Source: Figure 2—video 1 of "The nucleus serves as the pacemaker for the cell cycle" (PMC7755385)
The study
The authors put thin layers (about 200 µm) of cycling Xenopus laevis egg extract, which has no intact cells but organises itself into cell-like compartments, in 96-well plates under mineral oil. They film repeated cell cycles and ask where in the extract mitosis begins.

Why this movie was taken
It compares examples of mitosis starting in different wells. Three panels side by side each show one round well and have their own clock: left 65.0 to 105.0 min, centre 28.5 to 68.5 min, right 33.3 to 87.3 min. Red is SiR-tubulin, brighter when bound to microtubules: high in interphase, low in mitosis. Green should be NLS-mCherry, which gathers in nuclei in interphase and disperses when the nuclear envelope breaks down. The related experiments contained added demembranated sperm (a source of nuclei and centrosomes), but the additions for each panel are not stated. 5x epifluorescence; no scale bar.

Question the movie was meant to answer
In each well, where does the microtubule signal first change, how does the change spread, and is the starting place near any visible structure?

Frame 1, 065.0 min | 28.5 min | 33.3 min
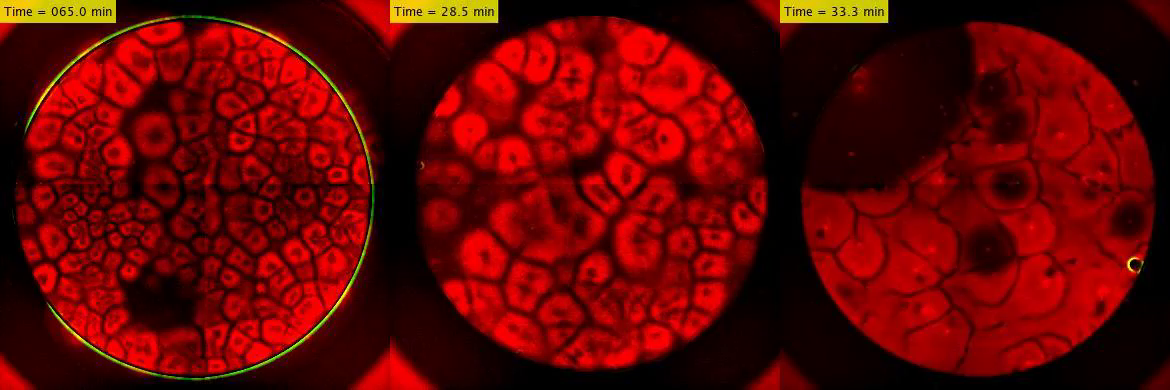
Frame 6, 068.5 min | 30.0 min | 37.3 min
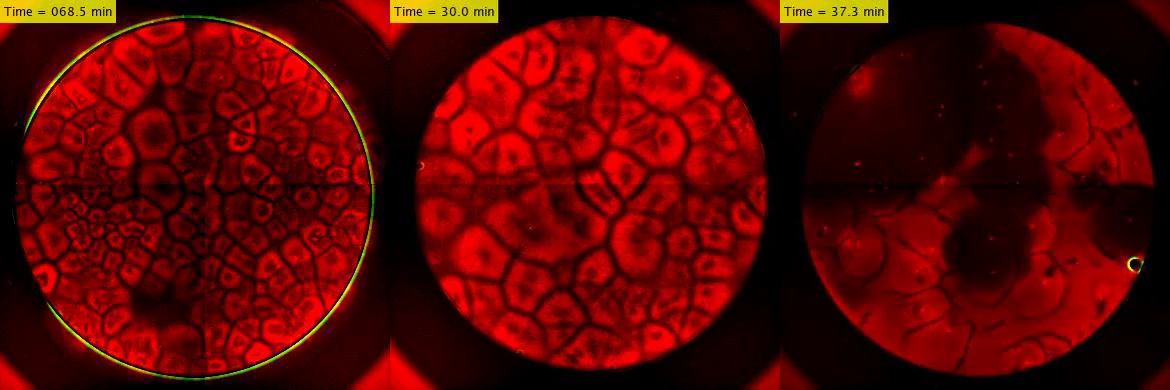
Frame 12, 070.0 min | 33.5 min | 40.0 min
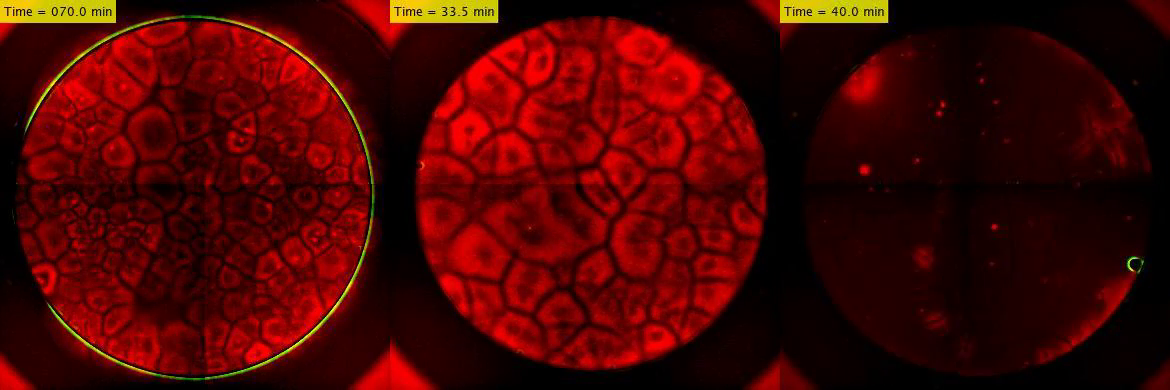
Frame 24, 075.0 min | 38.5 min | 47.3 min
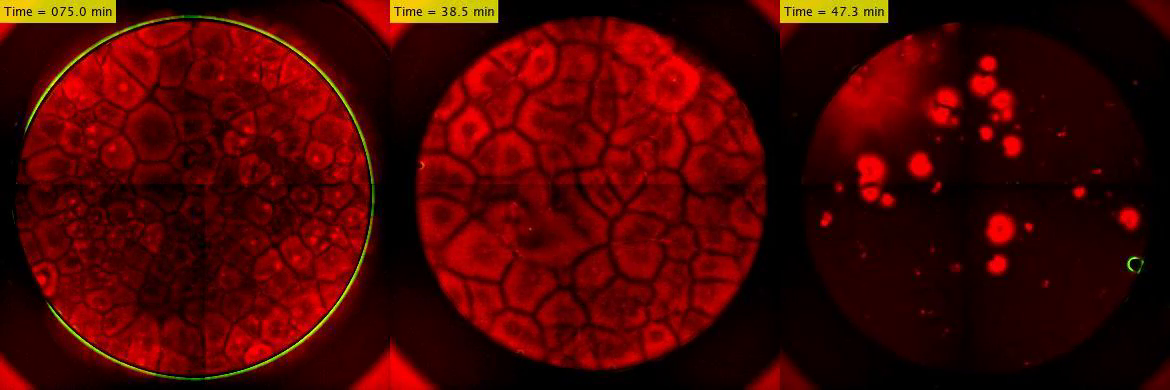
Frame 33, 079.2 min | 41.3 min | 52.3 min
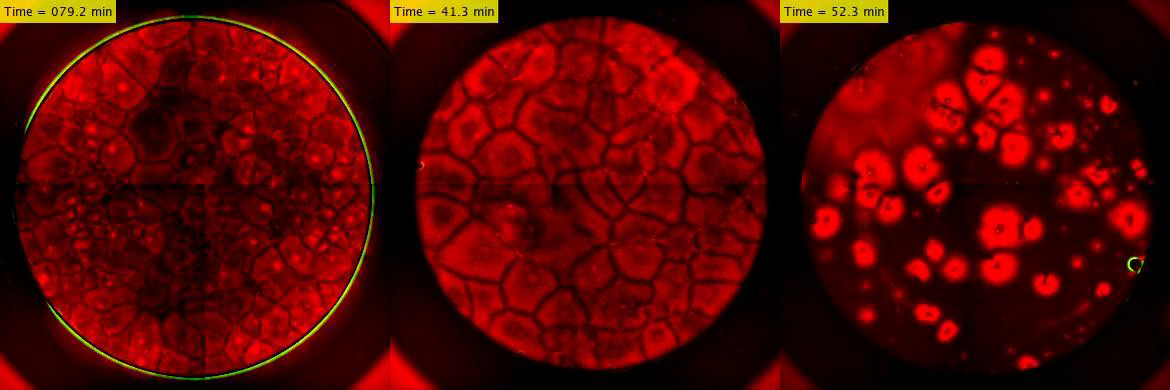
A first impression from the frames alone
A nucleus-free stretch of edge appears to cycle at least twice as fast as the rest of the same well. Seen: the sector is already cleared at 33.3 min and SiR-tubulin is regrowing at its outer rim. The regrown patch clears again from 53.3 min, while asters elsewhere are still growing. New asters form there from about 67-68 min. Central sites clear at about 33-38 min and again only at about 80-83 min. Inference: repeat clearing takes roughly 20 min or less at the edge and about 45-50 min in the centre. A simple phase lead would shift both events equally, so this suggests a truly shorter local period. Possible causes are contact with the wall or oil, lower nuclear content, or locally different cyclin synthesis or degradation. The first clearing was not filmed, so the early dark sector could be something other than mitosis.

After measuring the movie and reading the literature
Edge patch cycles somewhat faster, not twofold
One stretch of the well's edge with no visible nucleus does run a shorter cell cycle than the rest of the frog-egg extract (about 39 against 51 minutes), but the claimed twofold difference comes from timing only part of the edge cycle against a whole cycle elsewhere, and the paper already describes such fast edge sources.

What cannot be tested comes first. The sector's first mitotic entry and the second exit elsewhere were not filmed, there is no Cdk1 reporter, and only one edge source completes one cycle here. The cause is therefore untested.

In the right-hand well, a stretch of rim at upper left has already lost its microtubule signal when the clip opens, and a patch near the wall is regrowing. The patch clears again from about 53-57 min, and new asters appear at about 66-70 min. The first reader saw this correctly. The dark state is not missing extract: it stays brighter than outside the well, and the second clearing travels inward as a sharp front. No nuclear marker is visible inside the sector.

The claim of a cycle at least twice as fast mixes two clocks. Some 20 min at the edge is interphase alone; 45-50 min in the centre is entry to entry. Exit to exit, 18 of 28 sector blocks finished in 34-41 min, and the other 10 had re-entered mitosis. Elsewhere 61 of 236 blocks finished entry to entry, in 45-53 min, and nearly all the rest were still waiting. Allowing for unfinished cycles, the medians are 39 and 51 min, a ratio of about 1.3. Interphase is 24 against 37 min, and mitosis is about 14 min in both. A plain head start would not give this, so a shorter local cycle stands as the likely reading.

It is not a general property of edges. In five other movies the rim and interior medians agree within 0.8 min, and only one, the no-sperm well, has a rim site clearly faster: 38.6 against 47.9 min over cycles 2-4. Its advantage disappears in cycles 5-6.

The paper knows this. This panel is its named edge example, and Figure 2 supplement 1 shows what looks like the same clearing. Edge acceleration is plotted in Figures 2H-I and 3D, averaging about 3 min with a tail beyond 10 min, where this well's roughly 12 min falls. Nolet and colleagues (PMC7314552) report boundary-driven waves and attribute them to nuclear regulators gathering at boundaries, which does not obviously fit a site without visible nuclei. The source paper offers no cause for edge sources.

What remains new is the length of this particular cycle and the saving in interphase. Low interest: an already classified edge pacemaker whose speed was overstated.

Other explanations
1. Twofold or faster local period (about 20 min), as the reader says: 0.02. The 20-24 min is interphase alone; 0 of 18 finished sector blocks had a cycle under 34 min.
2. Pure phase lead with equal periods: 0.08. Predicts about 50 min exit to exit in the sector; measured 34-41. It survives only if exit-exit elsewhere, not filmed, were much shorter than entry-entry; in the no-sperm well they agree within a few minutes.
3. Retraction, focus or bleaching: 0.01. Brightness stays above the outside-well level, the front travels and the signal regrows.
4. Microtubule-depleted but non-mitotic zone (labelled elsewhere in Fig 2A): 0.03. It spreads as a wave and regrows; Fig 2 supplement 1 marks it as mitotic entry and exit.
5. A nucleus or DNA at the wall, unseen or out of focus: about 0.15, not excluded and compatible with a fast local cycle.
6. Wall or oil contact in general: not sufficient. Most of this rim was ordinary, and rim and interior medians agree within 0.8 min in 5 of 5 other movies.

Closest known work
PMC7755385 (source, opened) is nearest: same phenomenon, class and well. Edge sources average 3.5 +/- 3.4 min faster, a few 10 min or more; this source's roughly 12 min (up to about 15 beside it) lies in that tail. Left as new: only this well's interval and its placement in interphase.
PMC7314552 (Nolet 2020, opened): pacemakers oscillate faster than their surroundings; waves are boundary-driven in wider tubes and thin 1 mm droplets, attributed to nuclear regulators building up at boundaries. Differs: needs nuclei, and no waves were seen without them.
PMC11237086 (opened, passages only): mitotic wave speed and first-cycle length against cytoplasmic concentration in tubes; no edge period found.
Forbes 1983 and Cheng & Ferrell 2018 are cited by the source for edge starts; not opened.

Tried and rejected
Uncorrected medians (37.6 vs 49.1 min) are both biased short by the end of the clip, so I replaced them with censoring-adjusted block medians. Extrapolating the unfilmed first front backwards at the second front's speed implied an implausibly long first mitosis, and early entry can be near-synchronous, so it was not used. Per-pixel values below 40 min elsewhere lie on compartment borders and image seams and fall away in blocks. The first front's straight border lies on a stitching cross, so its outline is unreliable. The automated rim survey of other movies is coarse, and its green signal (maximum within 30 px) could not separate nuclei from bubbles or rim glare, so I do not score nucleus-free status in those four movies. A literature search for oil or interface effects returned nothing relevant.

